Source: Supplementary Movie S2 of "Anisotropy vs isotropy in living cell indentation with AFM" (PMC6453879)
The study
The authors combine an atomic force microscope (AFM) with a spinning disk confocal microscope to watch living adherent cells while a spherical probe presses on them from above, and ask how the local geometry of deformation relates to the actin cytoskeleton. NIH 3T3 fibroblasts and MDA-MB-231 epithelial cancer cells are compared.

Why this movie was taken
It is the F-actin recording of MDA-MB-231 cells, with no drug treatment mentioned. The single grey channel is SiR-actin, a live-cell F-actin stain; a companion movie uses a membrane stain, and the match to this file rests on its caption and file order. One focal plane is recorded throughout. The probe is a 5 µm diameter silica bead on a cantilever, moved vertically at 50 nm/s in this protocol; maximum indentation is 2000 nm at 3.5 nN. The probed cell and bead position are not labelled in the frames seen. The printed clock runs from 00:00 to 00:49, apparently min:s, over 215 frames. Scale bar 10 µm.

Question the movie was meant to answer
How does the F-actin signal in this plane change, if at all, during indentation, and what is the shape of any change?

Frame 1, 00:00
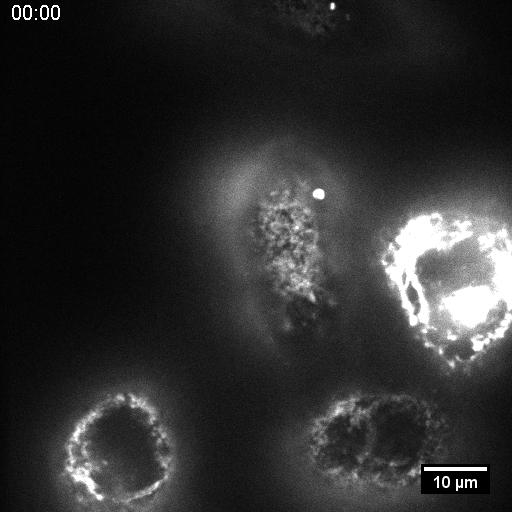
These MDA-MB-231 cells are held in shape by the actin cortex, a thin, myosin-tensed filament mesh tied to the plasma membrane. In adherent cells generally, this mesh resists brief pushing together with the cytoplasm and the stiffer nucleus, while filament turnover remodels it over seconds to minutes. The experiment asks how the cortex deforms when a 5 µm bead presses from above: whether it dips locally beneath the contact or gives way over a wider area.

One optical plane cuts cells of different heights. The central cell appears as a mottled patch of F-actin about 10 µm wide without a clear rim, so the plane probably grazes its dorsal cortex, with the cell's deeper, wider body giving the surrounding haze. The two lower cells are cut through their sides, where ragged cortex rings a dim interior. A faint strand crosses one interior; it is probably actin inside a single cell, because the companion membrane recording of the same cells shows one outline with no membrane across it. The neighbour to the right stains so strongly that it saturates, hiding changes in its brightest actin.

Nothing yet shows a dent, so I take this as the starting state, though contact cannot be excluded. If the central cell is the target, sinking cortex should leave this plane and open a dark hole in the patch.

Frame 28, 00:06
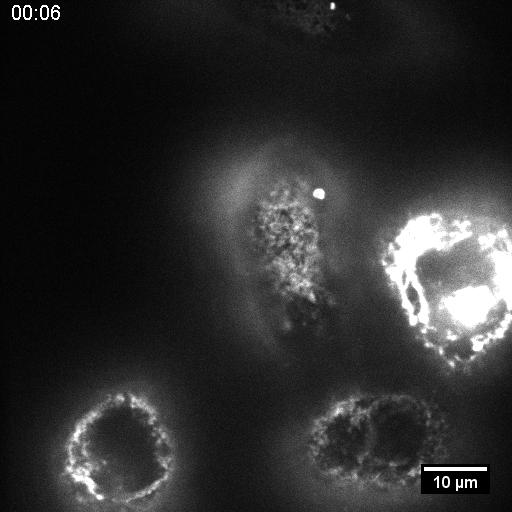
The actin cortex holds its arrangement over these six seconds, and no cell shows a dent. The central cell keeps its mottled actin patch, with the same outline and most of the same coarse mesh. Its finest texture varies, but no more than between neighbouring frames. The dimmer area at the patch's lower end was there at the start, so it is not a hole opened during this interval. The cut walls of the surrounding cells also stay in place, which argues against a general contraction or a focus shift.

This stillness does not show that the probe is off the cell. At 50 nm/s the bead would travel only about 300 nm in this time, less than the usual thickness of a confocal optical section, so a slightly lowered cortex could remain in view. Cortical filaments in other cells turn over within tens of seconds, so a largely persistent mesh is expected and gives a baseline for any later loss of signal.

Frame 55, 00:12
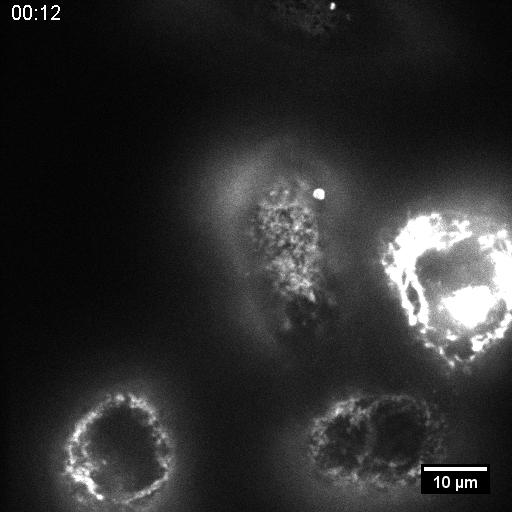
The central cell's cortex still shows no dent after twelve seconds. Its actin patch keeps its outline, and no dark hole opens within it. Small bright spots in the mesh shift or fade, but these differences are about as large as those between neighbouring frames. They could reflect filament turnover, small vertical movements of the cortex or noise. The cut cortex of the surrounding cells stays in place, so the focal plane has probably held steady and the cells are not visibly contracting.

If the bead had been pressing since the start at 50 nm/s, it would have moved about 600 nm, and a cortex sinking that far should begin to dim beneath it. The persistent patch therefore makes early, steady indentation of this cell less likely. Probably the bead is still approaching, has only just made contact, or is over another cell.

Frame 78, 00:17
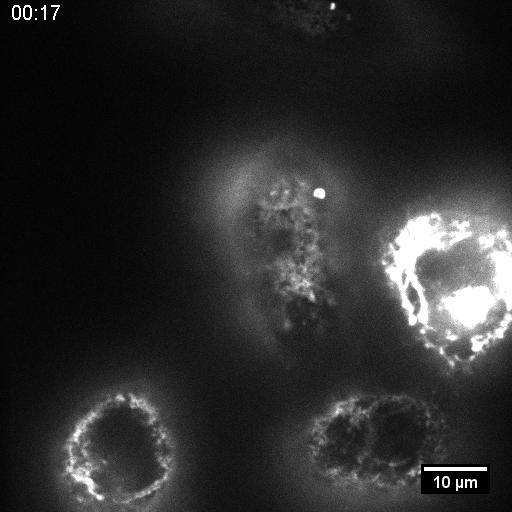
The central cell's dorsal cortex is now giving way locally, very probably because the bead is pressing on it. F-actin in the middle of its patch, toward the side away from the bright neighbour, starts to fade at about 00:14. By 00:17 it has become a dim, soft-edged hollow roughly 4–5 µm across. The mesh above, below and to the neighbour's side remains, somewhat weaker in places, and its landmarks barely move sideways. That fits cortex bending downward out of the optical section, with a gradual slope around the contact rather than a sharp punch.

Local filament disassembly could also dim the stain, but a single focused, growing hollow during a probe approach favours displacement. Focus drift is unlikely because the other cells' cut cortex is unchanged. The bead being over another cell now looks unlikely. The gradual onset does not date contact, since the cortex must sink some distance before it dims.

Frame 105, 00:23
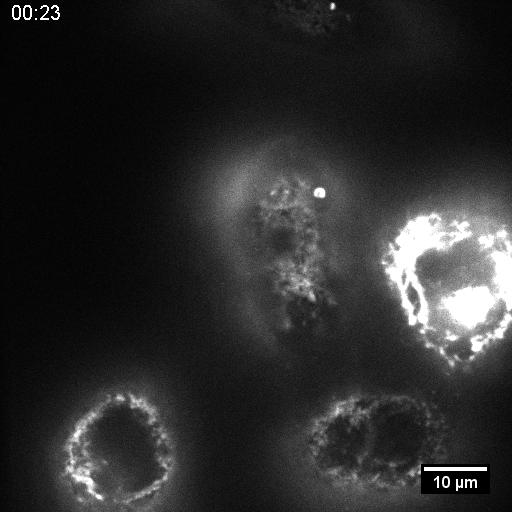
The central cell's dorsal cortex reaches its deepest visible yielding and then begins to return, so the bead has probably reversed within this interval. F-actin at the contact keeps fading from 00:17 to about 00:21, when the pit's centre holds some 45% of its starting signal. The fading then turns around without a clear pause: by 00:23 the centre is only slightly brighter, but the surrounding mesh is plainly refilling. The dark core is about 4 µm across, yet at the turning point signal is lost over some 8–9 µm, most of the patch's width. The cortex therefore seems to slope down gently well beyond the contact. Its landmarks show no clear sideways flow toward the pit, and no bright actin rim forms.

The core's width suits the cap of a 5 µm sphere, but need not be the bead's own cross-section. That would require the bead to sink about 1 µm past the plane, or 20 s at 50 nm/s, whereas the pit took about 7.5 s to form. Either the motion was faster than stated, the clock is not real time, or the dark area includes sloping cortex. Local disassembly is unlikely: the companion membrane recording shows the cell surface of this same cell deforming at this same place.

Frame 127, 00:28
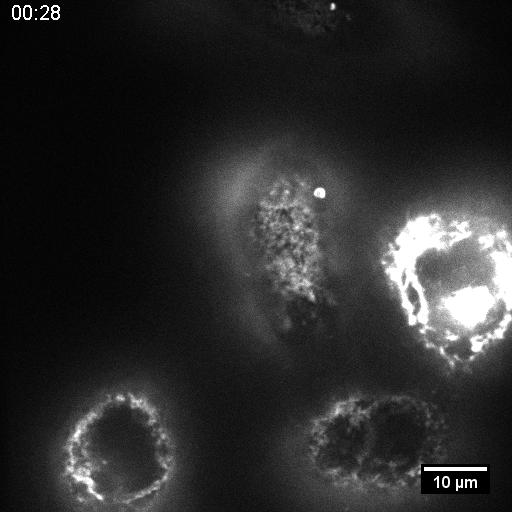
The dorsal cortex of the central cell continues its return, very probably rising with the withdrawing bead. The hollow narrows from the outside inward: mesh brightens around the former core first, and the core itself fills last. The core regains half of its lost signal at about 00:26, and by 00:28 F-actin mesh covers it at close to its starting brightness. The lower end of the patch and the other cells' cut cortex barely change, so refocusing is unlikely.

The return mirrors the loss: about 5 s separate the deepest point from half-signal on either side. Cortex that follows a rising bead with no visible lag behaves elastically on this time scale, as expected if a largely intact mesh was bent down and returned under its own tension and the cytoplasm's push. With no bright actin ring or inward flow, disassembly followed by regrowth is less likely, since it would not be expected to retrace the loss so closely. The bead sets the pace of the return, so this does not measure how fast the cortex could recoil when free. Signal in one plane also does not measure depth, and full mechanical recovery cannot be claimed.

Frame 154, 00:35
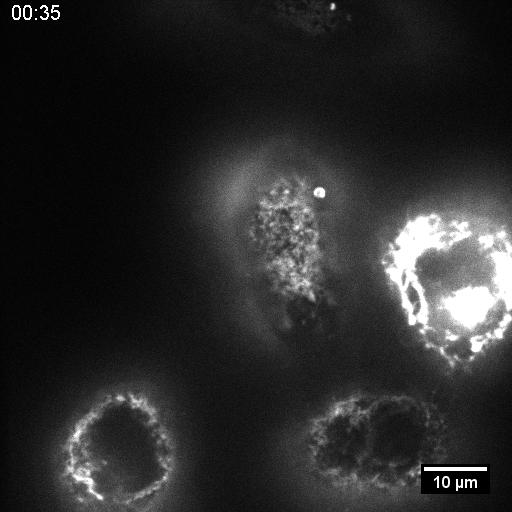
The central cell's cortex finishes refilling and then starts to change in a second, slower way. The former pit comes back to about its starting brightness by 00:29–00:30, allowing for bleaching. From then on F-actin signal at the contact site slips down again, by nearly a tenth at 00:35, while the mesh around it brightens by about as much and reaches slightly farther outward. The coarse mesh pattern persists and no sharp pit or bleb forms, so this does not look like a second indentation of the same kind.

A fading centre with a brightening surround has several possible causes. The contact site may be sagging back while displaced cytoplasm lifts the cortex around it, or filaments may be thinning at the site and gathering around it. The cell may also be standing slightly higher in the plane: cutting a dome lower down turns a patch into a ring. That last effect probably contributes, because the cut outlines of the lower cells also widen slightly, but the grazed cell at the field's far edge does not change. The first, fast deformation was therefore largely reversible, but the cortex has not simply returned to rest.

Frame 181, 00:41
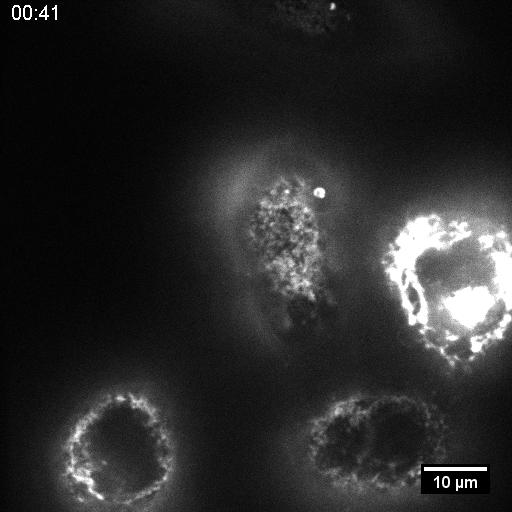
The dorsal cortex of the central cell keeps drifting toward a dimmer centre and a brighter surround. By 00:41 F-actin at the contact site is roughly 13% below its starting signal and the mesh around it almost a fifth above, once bleaching is allowed for. The mesh still covers the site with the same coarse pattern, and there is no sharp pit and no bleb.

The slow, steady pace differs from the rapid loss and return under the bead, which argues against a new press. In other cells cortical filaments turn over within tens of seconds, so some actin redistribution around the loaded site is possible by now. A geometric cause is equally possible: slow sinking of the contact site, a rising flank, or a plane cutting this dome slightly lower. The lower cells' cut rims have crept outward by a fraction of a micrometre, so focus or cell height is not perfectly fixed. SiR-actin alone cannot tell more filaments from filaments that have moved into the plane.

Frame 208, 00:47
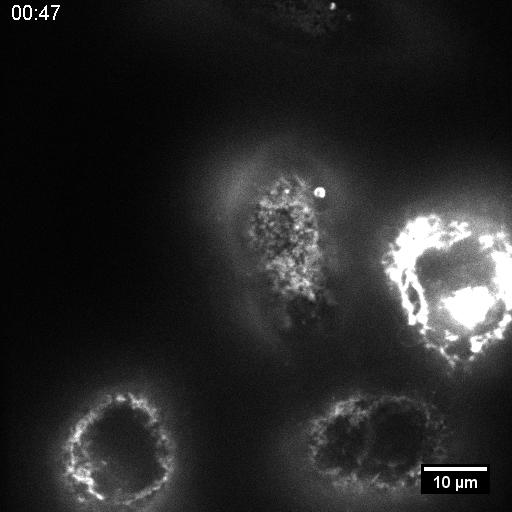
The central cell's dorsal cortex now carries a clear late change: a dimmer, more loosely meshed centre about where the bead pressed, framed by brighter mesh. By 00:45 the centre is some 15% below its starting F-actin signal and the surround about 20% above it, though the surround is now levelling off. The patch has also spread a little toward its upper end and the flank away from the bright neighbour. No sharp pit, bleb or drawing-in of the mesh appears.

The centre dims a little further in a small step at 00:46–00:47, but the cell-free area beside the cell dims too. That step is therefore probably optical, perhaps the probe's arm moving clear, and not actin loss.

The late change could be a shallow residual dent with raised cortex around it, a modest shift of filaments from site to surround, or a plane slowly cutting the dome lower. The companion membrane recording of this cell shows the same late dimming of the centre, which favours a change in surface height over actin turnover alone. The first response still reads as passive bending and return of a connected cortex.

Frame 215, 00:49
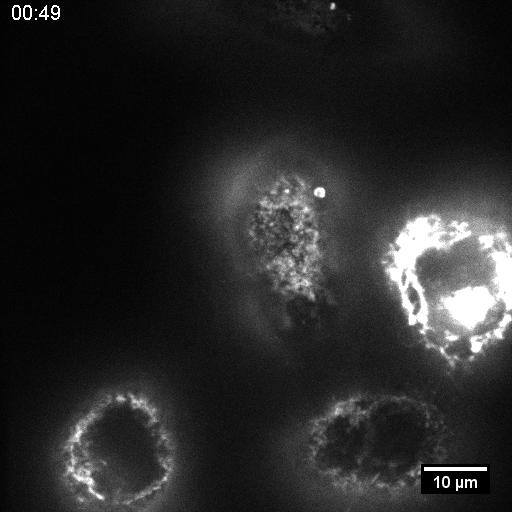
The central cell's dorsal cortex does not visibly change over these last two seconds, and the recording ends about 20 s after the pit refilled with the deep pit gone but the starting state not fully restored. F-actin mesh covers the contact site, where it stays dimmer and looser than the brighter mesh around it. Two seconds are too short to show whether this pattern is still developing or relaxing, so its cause stays open.

The cortex seems to have stayed connected enough to return after a brief load without tearing. The neighbouring cells show no sudden response in this plane, only a slight gradual widening of the lower cells' cut outlines. What this plane cannot tell is how deep the cortex was pushed, how the basal actin responded, or whether the final pattern comes from surface height or from filaments exchanged within the mesh.

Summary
MDA-MB-231 cells keep their surface shape through a thin, tensed actin cortex, supported by cytoplasm and nucleus. This plane grazes the central cell's dorsal cortex as a mottled F-actin patch and cuts its neighbours through their sides. The patch showed no dent until about 00:13. F-actin then faded locally, reached its lowest at 00:21 and returned without a clear pause, with half the loss regained at 00:26 and the site covered close to its starting brightness by 00:28–00:30. Loss and return mirrored each other, which fits a connected cortex bent down by the bead and following it back up elastically, and makes disassembly with regrowth unlikely. A slower change followed: by 00:45 the contact site was about 15% below its starting signal and the surrounding mesh about 20% above, allowing for bleaching. The other cells showed no matching fast loss, so focus drift does not explain the pit; their cut outlines did widen slightly, so slow drift may contribute to the late change.

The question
The movie largely answers the question. F-actin signal in this plane fell locally and returned. The change was a rounded, soft-edged pit with a dark core about 4 µm across, inside a wider dimmed zone of some 8–9 µm at its maximum. Onset at 00:13–00:14, the lowest point at 00:21 and refilling by 00:28–00:30 show this; 00:12 and 00:28 show the patch before and after. No bright actin ring formed during the press, but a dimmer centre with brighter surround developed afterwards. The bead is not visible, so the cause is inferred from place, shape and timing; the companion membrane recording shows the surface of the same cell deforming at the same spot. One plane cannot give indentation depth or separate bead cross-section from sloping cortex, and the patch is barely wider than the dimmed zone, which limits any test of roundness. This file alone does not compare cell types.

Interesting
After the pit refilled, the contact site dimmed slowly while the mesh around it brightened and spread outward (00:30–00:45). The cortex may keep a shallow dent with raised surroundings, filaments may have shifted outward, or the plane may cut the cell lower with time. That the pattern exists is clear; confidence in any one cause is low. The membrane stain also dims at the centre late on, which favours surface height, and a grazed unpressed cell at the field's edge did not change. SiR-actin derives from a filament-stabilising compound (PMC12684325), so it may itself slow remodelling. Z-stacks with membrane and actin labels over several minutes, plus unpressed controls, would test this.

The saturated neighbour contains an intense internal actin mass, and in the companion membrane recording large round blebs or vesicles surround it. It could be a stressed or rounding cell, or one that retains more SiR-actin. The difference is clear; its cause is unknown. Fixed phalloidin staining, a viability dye and the efflux inhibitor verapamil, which raises SiR-actin labelling in some cells (PMC12684325), would separate these.

A faint actin strand crosses one lower cell. The membrane recording shows a single outline with no membrane there, so two touching cells or recent daughters are unlikely; actin beside the nucleus or an internal bundle is more probable. Confidence is moderate that it is internal. A DNA label with z-stacks would settle it.

